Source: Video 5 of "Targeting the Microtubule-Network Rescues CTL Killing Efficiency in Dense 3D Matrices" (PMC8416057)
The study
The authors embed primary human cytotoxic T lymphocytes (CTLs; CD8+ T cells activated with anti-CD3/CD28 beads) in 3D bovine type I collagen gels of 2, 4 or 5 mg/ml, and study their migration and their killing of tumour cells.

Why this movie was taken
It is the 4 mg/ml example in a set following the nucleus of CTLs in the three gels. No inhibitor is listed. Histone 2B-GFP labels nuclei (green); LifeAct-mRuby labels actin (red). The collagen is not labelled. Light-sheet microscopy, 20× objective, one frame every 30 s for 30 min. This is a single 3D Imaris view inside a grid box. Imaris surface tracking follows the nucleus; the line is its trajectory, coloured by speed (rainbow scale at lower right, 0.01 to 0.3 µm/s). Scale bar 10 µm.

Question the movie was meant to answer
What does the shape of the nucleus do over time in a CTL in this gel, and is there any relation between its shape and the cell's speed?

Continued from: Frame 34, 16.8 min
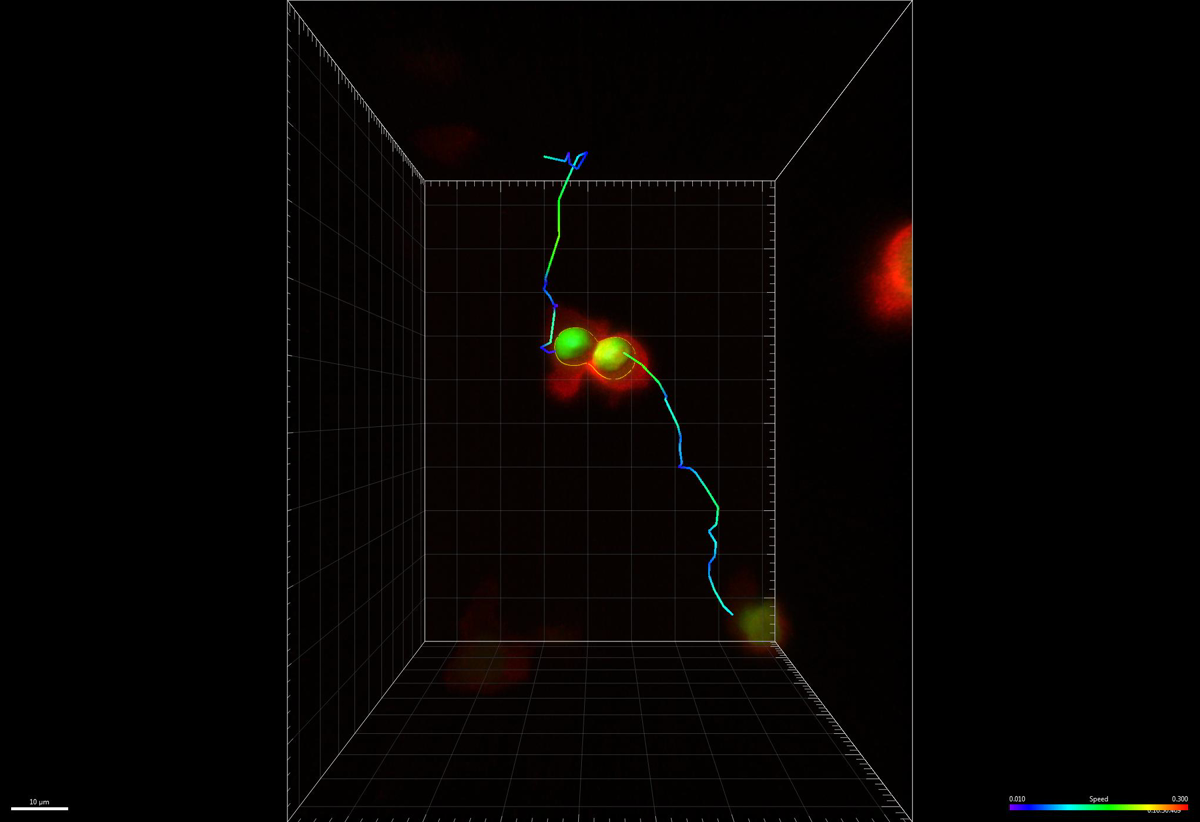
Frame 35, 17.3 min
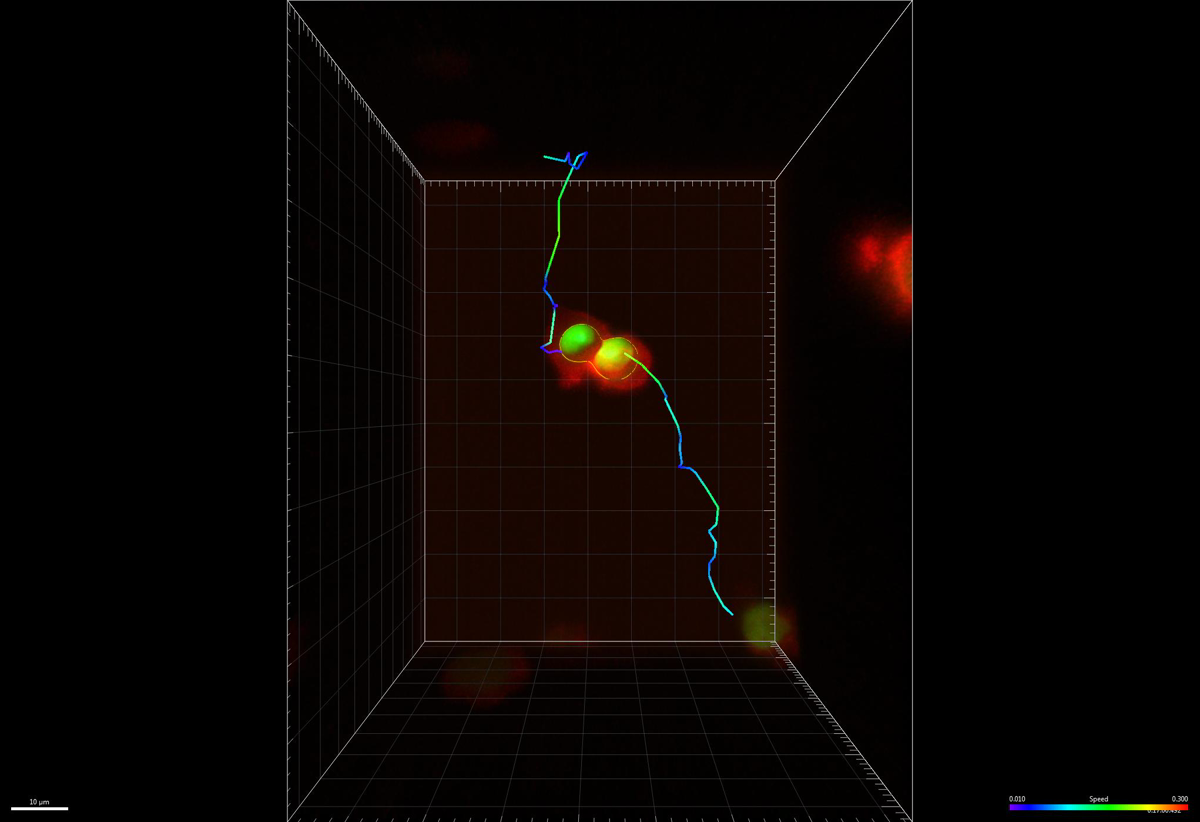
The killer T cell is still stuck in the pore, but its rear has begun to contract toward the plug. The rounded F-actin lobe on the rear flank shrinks by about 2 µm into a smaller, angular projection, so it did not become a new front. A bleb drawn back by a rebuilt actin cortex would fit its lifetime of about a minute, but a failed side protrusion could look the same.

The rear chromatin lobe edges forward by roughly 1 µm while the front lobe barely moves, bringing the two slightly closer together. This suggests a push from behind, probably by actomyosin, though the shift is small. The lobes keep similar sizes and the neck persists, so no clear transfer of chromatin has resumed. The F-actin cap still surrounds the front lobe, facing the path. The newly exposed track reads near the slow end of the scale, again pairing a tightly pinched nucleus with near-arrest.

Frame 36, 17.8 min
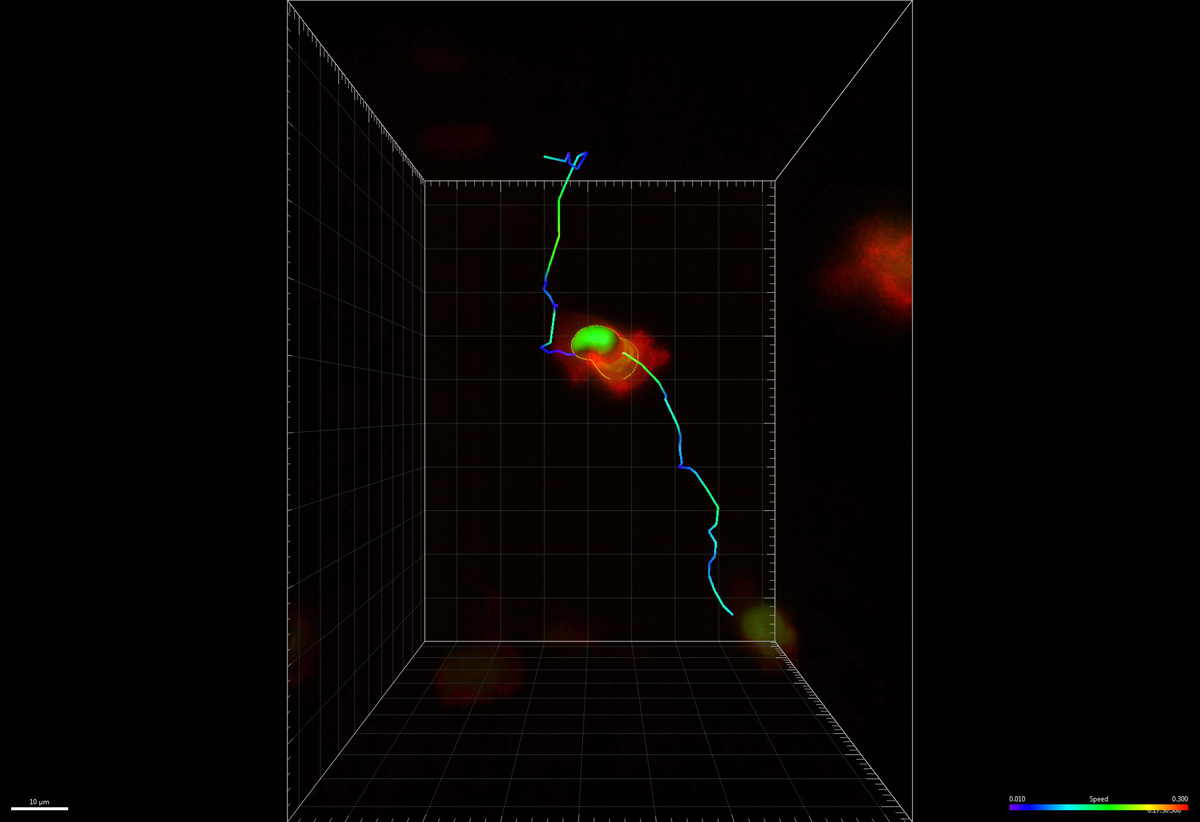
The killer T cell starts to work free of the pore: its rear chromatin lobe moves about 2 µm toward a nearly stationary front lobe, shortening the dumbbell and broadening its neck from about 4 to about 6 µm. The front lobe looks dim because F-actin now overlies it in this view, but the tracked surface outline still shows both lobes, so chromatin has not been lost. The neck may be widening because fibres yield or chromatin is pushed into it; a tilt of the nucleus could exaggerate this.

F-actin spikes reappear ahead of the front lobe, replacing the smooth cap, so protrusion toward the coming path has probably resumed. The actin-rich rear edge also moves forward, by about 1 µm, so the rear is still contracting but the nucleus moves further than it does. Frontal pull, or contraction close around the nucleus, probably adds to the push from behind. The nucleus still advances slowly, but now shortens before the faster track segment ahead.

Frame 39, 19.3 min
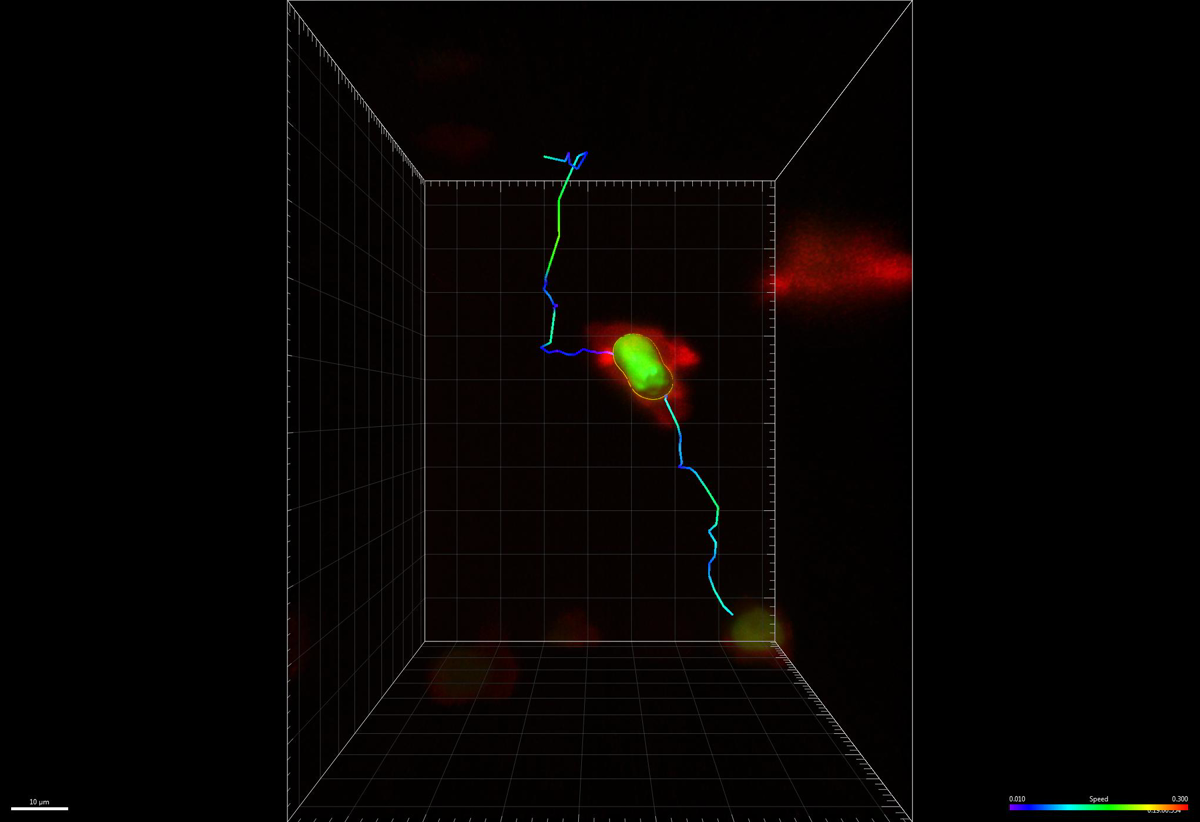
The killer T cell frees its nucleus from the pore, then turns and speeds up. By 18.3 min the dumbbell has become one compact body about 10 µm across, and in the same step the F-actin-rich rear edge jumps forward by about 3.5 µm, together with the rear of the chromatin. The rear thus retracts just as the nucleus comes through. That fits contraction pushing it out: activated T cells need myosin IIA to squeeze their nuclei through endothelial barriers (PMC3777879), though no myosin is labelled here. Rear detachment after release would look similar.

A broad, shallowly notched bar follows at 18.8 min, and by 19.3 min it is a smoother rod whose long axis has swung toward the new path. The lost neck fits release from a constriction and partial elastic recoil; a lobe turned end-on could exaggerate the compact stage. The nucleus advances only about 2 µm in each of the first two steps, then about 4 µm in the last, near 0.14 µm/s in this view. Release from the pinch therefore precedes the speed-up, but the fast nucleus is still elongated. Alignment with the path and loss of the narrow neck appear to matter more than roundness.

F-actin projections shift around the cell until one tapers ahead along the path at 19.3 min, probably the winning front. A bright side protrusion still competes, and actin remains behind the nucleus.

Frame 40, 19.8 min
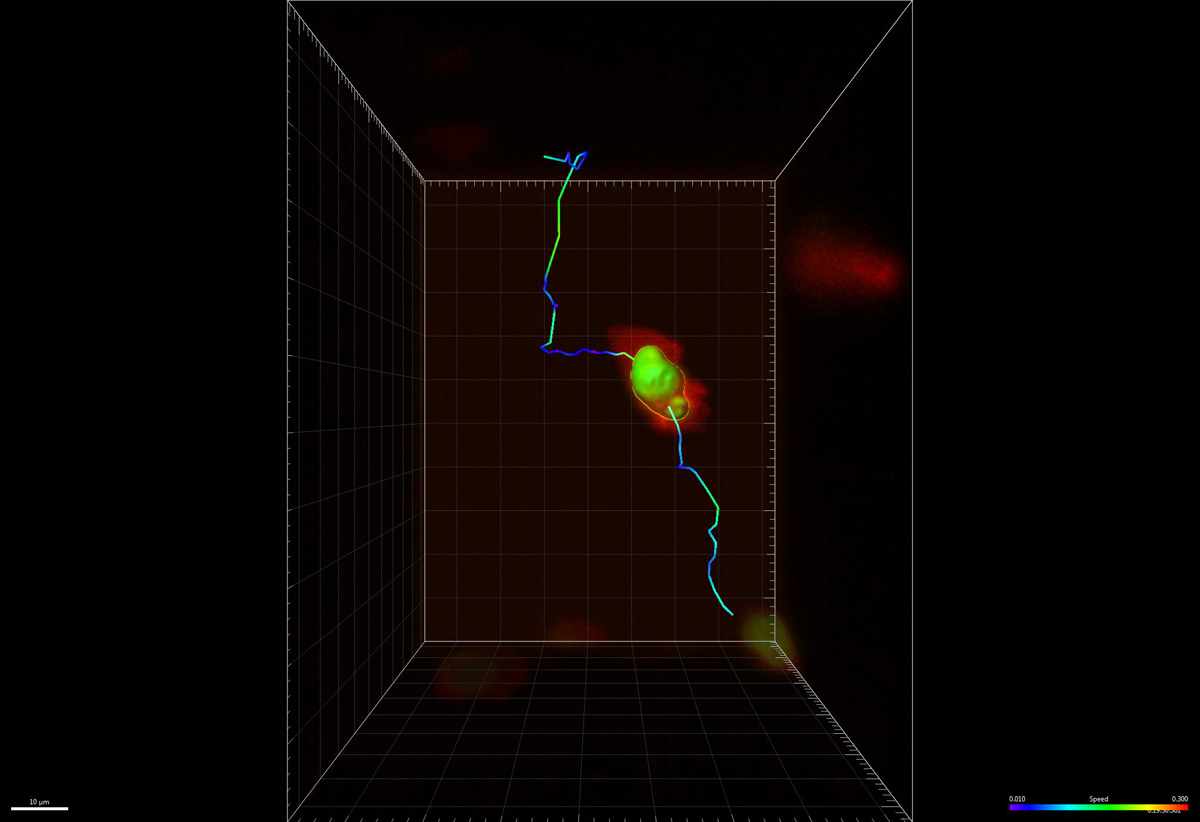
The killer T cell keeps up its speed along the new path while its nucleus changes from a smooth rod to a large rear lobe with a small forward bud. The nucleus advances about 4 µm in 30 s, near 0.13 µm/s, and the newly exposed track also reads faster than the crawl through the pore. The bud, roughly 4 µm across, sits just behind the actin-rich front, as at 4.1 and 13.2 min. It is probably chromatin entering the next gap ahead of the bulk, although a lobe rotating into view could look similar.

F-actin no longer forms the bright side protrusion, so that rival probably retracted or was swept forward. The front is now broader and more ruffled, but its tip hardly advances, so the nucleus is catching up with it. The actin-rich rear moves forward too, fitting whole-cell translocation rather than nuclear movement alone.

Fast movement with a budding nucleus again shows that deformation alone does not mean slowing.

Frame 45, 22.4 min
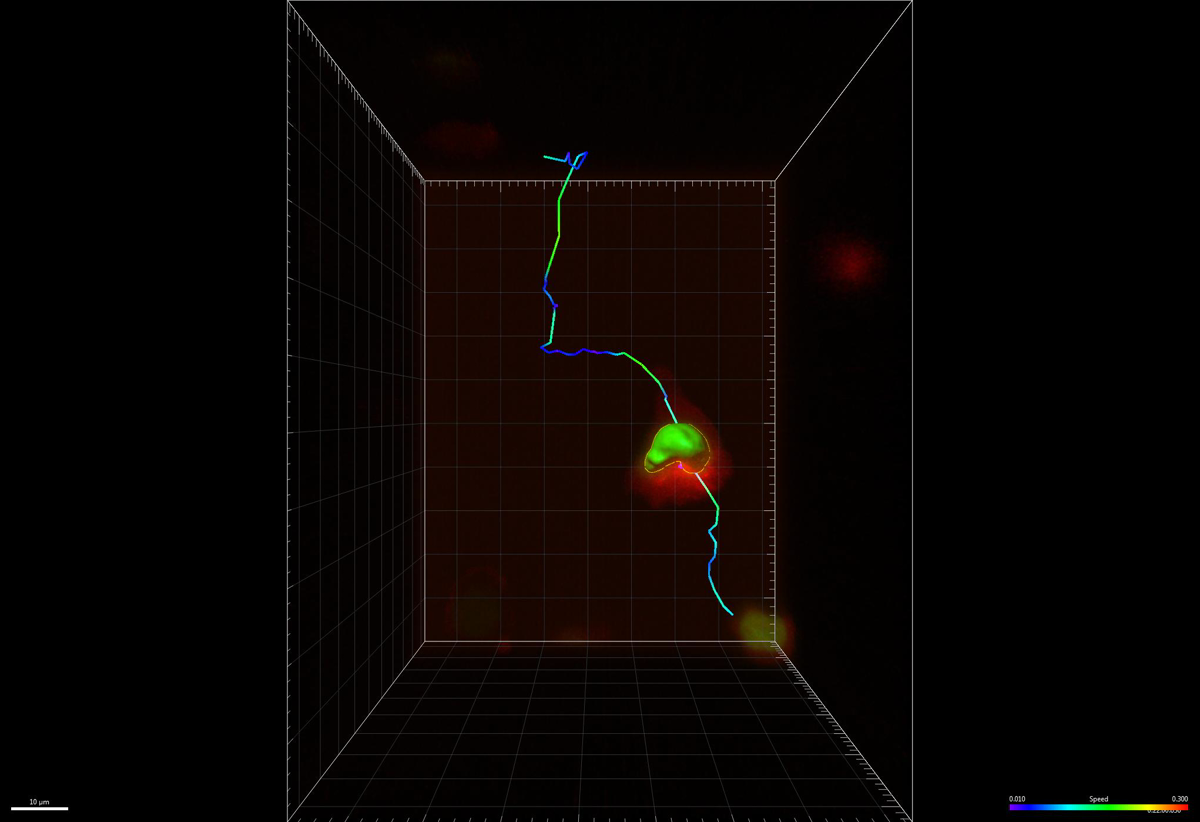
The killer T cell moves in a burst and then brakes as its nucleus turns broadside and bends. The front bud grows into a full lobe by 20.3 min, supporting chromatin transfer forward. The nucleus gathers into a compact body and barely advances by 20.8 min, then jumps about 5–6 µm by 21.4 min, ending as a bar lying across the path. It slows to about 0.05–0.08 µm/s as it bends into a crescent with its hollow facing forward.

F-actin stretches into a thin tail about 10 µm long during the jump, and the tail dims and shortens slightly by 22.4 min, probably as the rear contracts. A side protrusion fades while a broad F-actin fan spreads ahead and fills the hollow. Frontal actin may be indenting the nucleus, or the nucleus may be straddling an unseen fibre; these frames cannot separate the two.

The bar follows a fast step, so alignment with the path matters less than I suggested. The crescent fits slowing at a turn.

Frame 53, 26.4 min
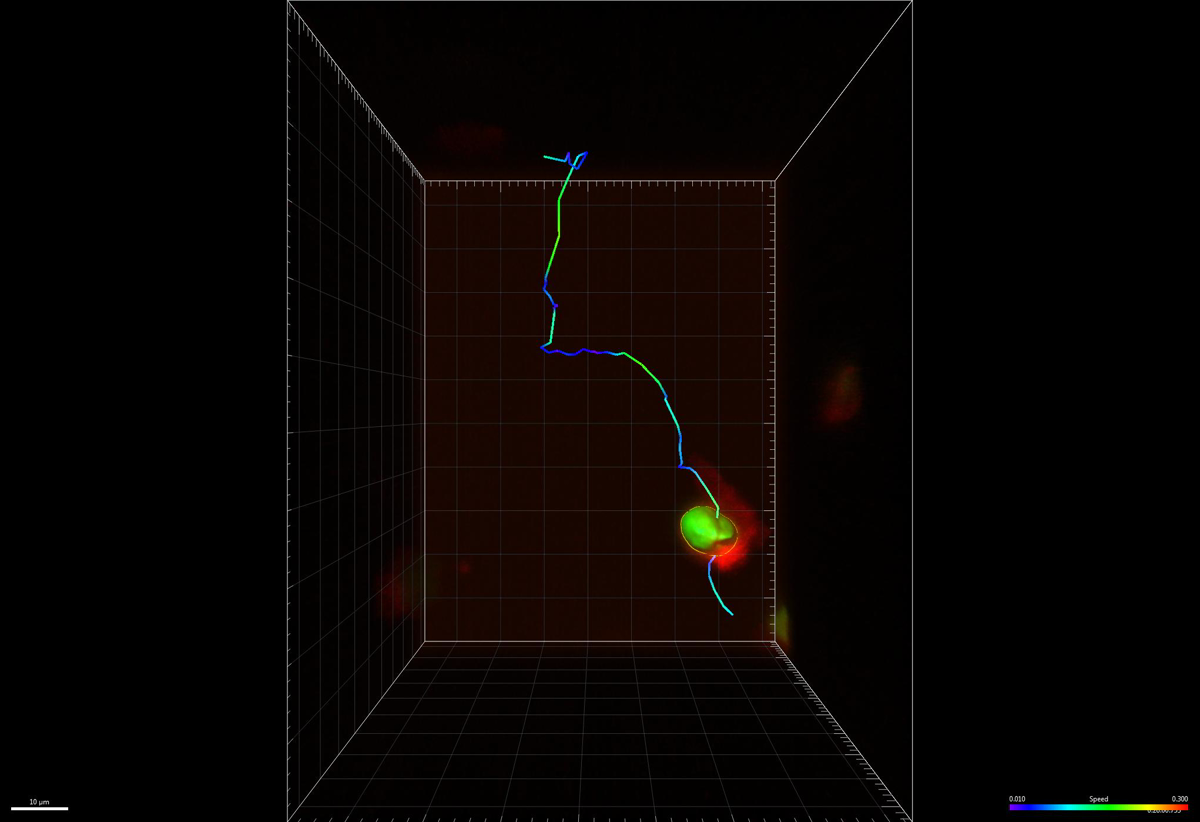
The killer T cell changes direction and then pulls its nucleus through another probable pore, this time quickly. The crescent becomes compact by 22.9 min while the nucleus moves on another 2–3 µm, over the place where its hollow had been. An F-actin indentation or a temporary bend therefore explains the crescent at least as well as a fixed obstacle. A thin finger on one flank disappears, and by 23.9 min a broad F-actin fan spreads from the other. By 24.4 min this fan has split into two branches; the nucleus follows the forward one, while the side branch lingers and later retracts.

The nucleus creeps at about 0.04 µm/s until 24.4 min, when it tapers to a tip beside a bright spot of F-actin. By 24.9 min a 6 µm lobe has passed that point, joined to the rear lobe by a neck about 3.5 µm wide. By 25.9 min the whole nucleus lies beyond the site, having moved at roughly 0.1–0.14 µm/s, again fitting a fixed constriction. It is compact afterwards, yet slows to about 0.05 µm/s as F-actin concentrates near its front and the tail shortens.

This neck is, if anything, narrower than the one that held the cell earlier, so pinch width alone does not set speed; traction or fibre compliance may differ.

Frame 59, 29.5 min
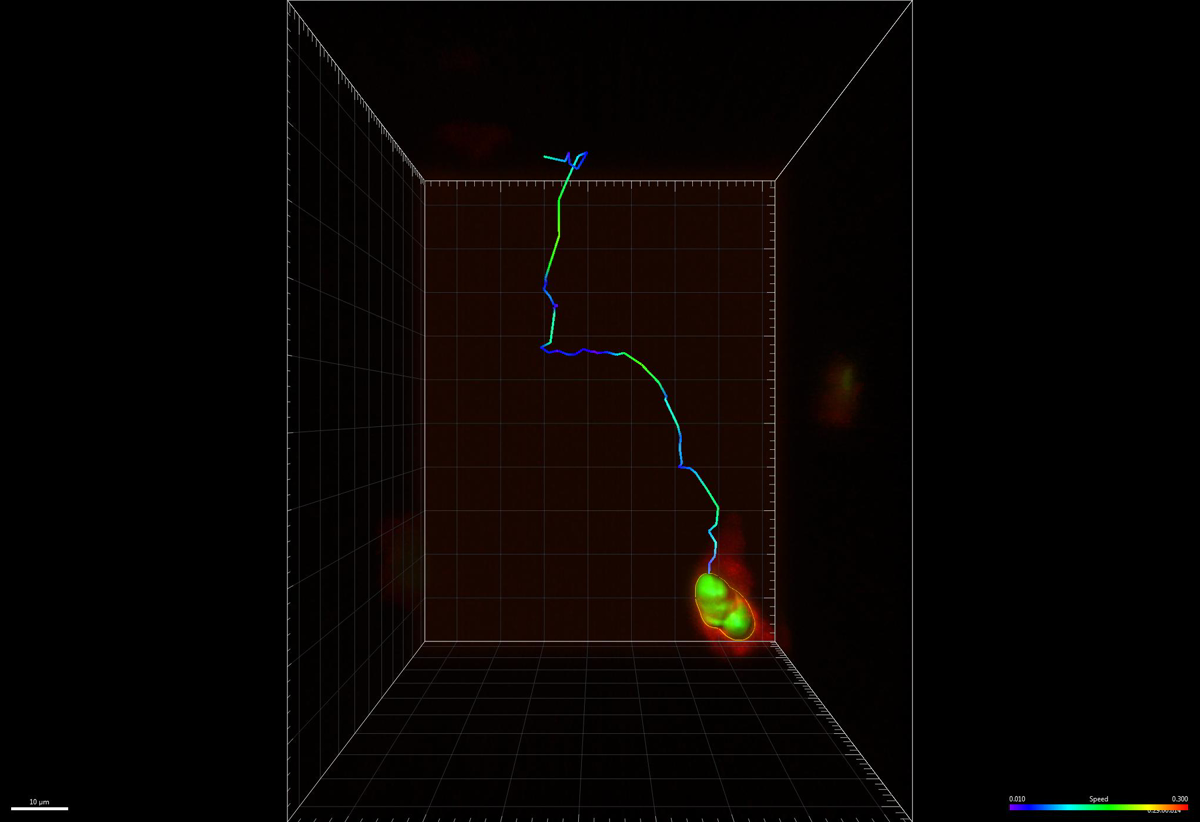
The killer T cell ends the movie still travelling through the gel, remaking its nucleus at almost every step. The compact nucleus stretches by 27.5 min into a boot about 15 µm long, with a thin shaft trailing a broad front. The shaft is drawn in by 28.5 min, probably by contraction around the rear. A new chromatin lobe then emerges ahead, beneath F-actin, and by 29.5 min the nucleus is a long, notched body about 14 µm in length. It may be entering another gap, but no neck stays in place long enough to show a pore.

A brief F-actin projection beside the rear disappears, while spikes flank the front at 28.5 min and give way to a forward fan, probably the winning protrusion. The nucleus covers about 14 µm in 3 min, slowing at the boot stage and reaching roughly 0.1 µm/s as it elongates again.

In this cell, then, the nucleus deforms repeatedly and often reversibly, but shape alone does not predict speed: stretched nuclei occur during stalls, turns and runs. The longest arrest came with a persistent tight neck, though a similar neck later passed quickly.

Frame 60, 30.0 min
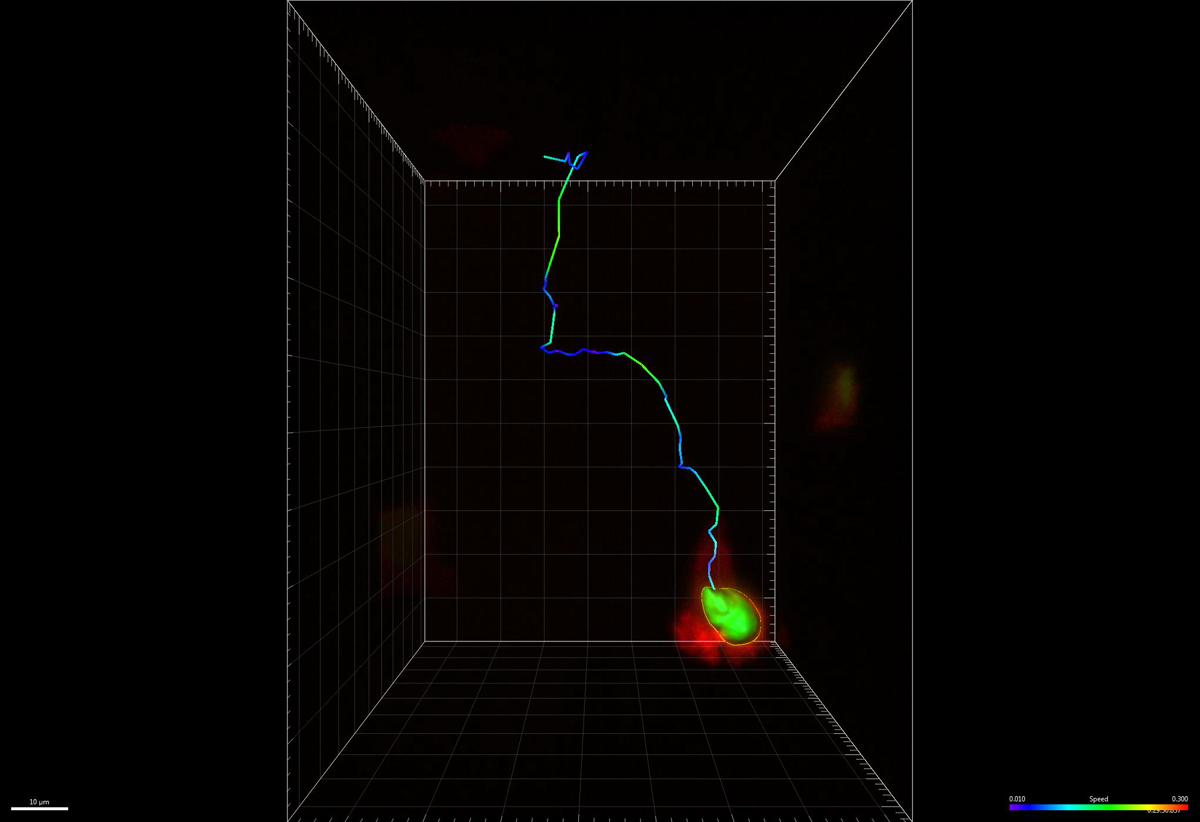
The killer T cell slows a little and gathers its nucleus while throwing out a broad new protrusion to one side of its front. The notched, two-lobed nucleus fills out into a smoother teardrop, wider at the front and tapered at the rear. Its rear edge advances about 2 µm and its leading edge about 1 µm, so the chromatin is probably being drawn or squeezed forward from behind, although rotation could contribute. The loss of the notch without a fixed neck weakens my suggestion that the nucleus was entering another gap.

F-actin now forms a bright, ruffled lobe beside the leading half of the nucleus, off its long axis, so the forward fan I called the probable winner may already have a rival. The movie ends before the nucleus can follow either. A fainter actin tail still trails.

The nucleus moves about 2 µm, near 0.06 µm/s, while becoming more compact, another case where rounding does not bring faster movement.

